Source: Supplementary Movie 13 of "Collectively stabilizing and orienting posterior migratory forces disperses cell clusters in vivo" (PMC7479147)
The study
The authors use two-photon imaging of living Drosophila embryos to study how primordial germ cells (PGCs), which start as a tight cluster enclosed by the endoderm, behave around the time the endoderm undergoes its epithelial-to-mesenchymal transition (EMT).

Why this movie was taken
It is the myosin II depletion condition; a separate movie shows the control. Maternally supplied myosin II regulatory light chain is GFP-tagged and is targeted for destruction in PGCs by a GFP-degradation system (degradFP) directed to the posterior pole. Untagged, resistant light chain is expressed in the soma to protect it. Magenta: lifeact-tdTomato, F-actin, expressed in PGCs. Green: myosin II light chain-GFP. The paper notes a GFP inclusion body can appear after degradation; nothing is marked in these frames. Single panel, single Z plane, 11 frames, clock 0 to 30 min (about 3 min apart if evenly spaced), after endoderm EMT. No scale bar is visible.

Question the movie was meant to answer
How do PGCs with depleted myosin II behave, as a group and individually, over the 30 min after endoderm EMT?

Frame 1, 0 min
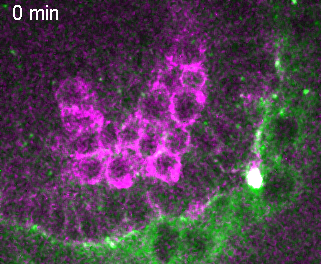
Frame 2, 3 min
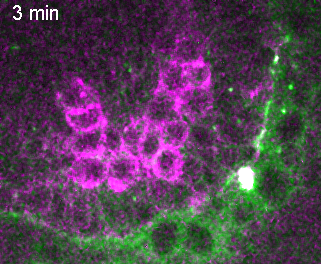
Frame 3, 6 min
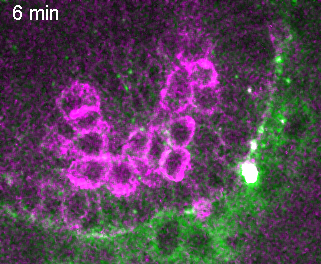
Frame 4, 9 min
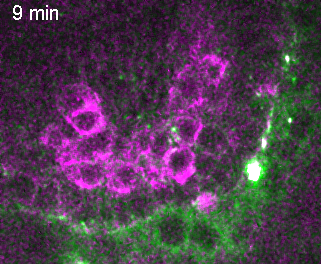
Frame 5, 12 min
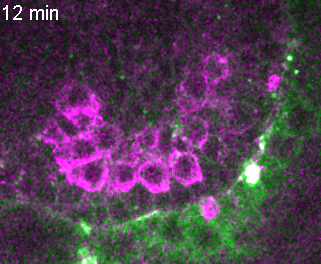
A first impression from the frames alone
GFP sits on the inner side of germ cells before they elongate, and also in a cell that does not leave. The notes report GFP at the tails of the teardrop cells. In the close-ups, faint GFP-actin overlap is already on the inner edge of the lower-right cell in several frames from 0 to 15 min, before its teardrop at 18 min. It is also on the inner edge of the third cell at 15-18 min, before that cell elongates at 21-24 min. The outward actin caps are as bright or brighter in lifeact yet show no comparable GFP, so simple bleed-through from lifeact is unlikely. Control germ cells concentrate myosin on their inner side, so this could be residual, correctly localised motor. The two cells that leave might then be incompletely depleted cells. Against a strict link, the lowest left cell shows similar inner overlap at 24-30 min without leaving. If the signal is residual myosin, the depletion phenotype would be a dose effect.

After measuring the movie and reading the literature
Leftover myosin marks cells that leave or stay
In one fly embryo whose germ cells were meant to lose the motor protein myosin II, some tagged myosin light chain remains on the group-facing side of a cell that later leaves, but just as steadily on a cell that stays, so leftover myosin there does not tell who will leave.

The test that matters most came out against the dose idea, and the tests of function cannot be run: four lower-row cells of one embryo show that leftover GFP on the group-facing rim does not separate leavers from a stayer, and mobility, heavy chain and ownership of the signal are unknown here.

These germ cells carry GFP on their maternal myosin light chain, which is targeted for destruction. The first reader saw GFP on the inner rim of two cells before they left and of one that did not. I traced the lifeact rim of each cell and compared GFP on the inward and outward arcs.

The lower-right cell, which leaves at 18 min, has an inward excess in 6 of 6 earlier frames on either definition of inward, with even lifeact. The third cell, which also leaves, has it in 2 or 3 of 5 frames, mainly at 18-24 min as it changes shape, so an early lead is weak. My first, fixed axis made the lowest left cell, which stays, look inconsistent. With inward taken as the direction to the group, that cell has the excess in 10 of 11 frames, from the start, with a mean of 1.37, against 1.48 and 1.19 for the two leavers. A fourth lower-row cell has it in 2 or 3 of 6. Upper-left cells show none that is consistent.

The bright spots are about twice lifeact-matched pixels in the first leaver, yet when compared only with other bright maxima in the cluster they rank second to fourth of 43-62, and the stayer's rank first to fifth. Lifeact clips on part of the rim and green rises a little with red.

Undepleted cells show inward GFP in 11 of 12 cell-frames in Movie 12 and by eye in Movie 8. Residual light chain in its usual place is thus the simplest reading, about 60%. A neighbour or remnant is the main rival for the first leaver, since a clump touches its rim at 6-9 min and is then left behind. A rear aggregate is not excluded.

The paper reports inward myosin in undepleted cells and suggests incomplete degradation. Fig. 5a-g and Fig. 3 do not mark or plot residual rear GFP in depleted cells. What is left as new is small: its position in a few depleted cells. I put the dose reading at 7%. Raw stacks of the ten depleted embryos, scored for rear GFP against departure time, with heavy-chain staining, would settle it.

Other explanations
1. GFP of a neighbour or inter-cell remnant (about 20%). For: a clump tracks from about (167,132) at 6 min to (183,119) at 18 min, touching D's rim at 6-9 min; the neighbour at (181,133) scores 1.91 because it faces the same clump; the paper describes foci left behind in the cavity. Against: a separate dot stays with D and ends at its tail.
2. Degradation inclusion or small aggregate at the rear (about 12%). For: Fig. 5b marks an inclusion body in this embryo. Against: that one is large and at the endoderm boundary; D's signal starts as a thin line. FRAP needed.
3. Lifeact bleed-through or clipping as main cause (about 3% for D; higher, perhaps 15%, for A). Green rises with red from 39-45 to 54-76 in the left block.
4. Chance bright specks: many cluster spots are as bright (D's is 2nd-4th among 43-62 maxima), so single specks mean little; D's six-frame arc bias is harder to get by chance.
5. Gathering of residual protein during retraction: fits C (late rise), not D or A at 0-15 min.

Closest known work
Nearest: PMC7479147 (opened; source). Same: inward myosin light chain in undepleted germ cells, and a stated guess of incomplete degradation. New here: only where leftover GFP lies in individual depleted cells of its own Movie 13, and that a stayer has it too.
PMC9473612 (opened passages): myosin at the rear of the same cells, RhoGEF2 acts dose-dependently, degradFP on RhoGEF2; not residual myosin.
PMC4379497 (opened passages): degradFP in flies, no cell-by-cell residue.
PMC12402285 (opened, no match for degradation terms).
The original degradFP papers were not found in the searchable set.

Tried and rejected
Link between inner GFP and leaving: rejected as unsupported after the fairer axis; my first fixed axis had hidden A's bias. Lifeact bleed-through as sole cause for D: rejected by arc ratios and matched pixels. Spot brightness as evidence by itself: weakened by the selection-matched ranks. GFP lead over elongation in C: weak. The outline aspect ratio was too crude to time elongation (D 1.02-1.16 before, 1.18 at 18 min). Yolk-side gradient: favours the outer arc, and inverts D at 18 and C at 27-30 min. Polarity-vector angles were noisy for C. No precedent found in the literature searches made.

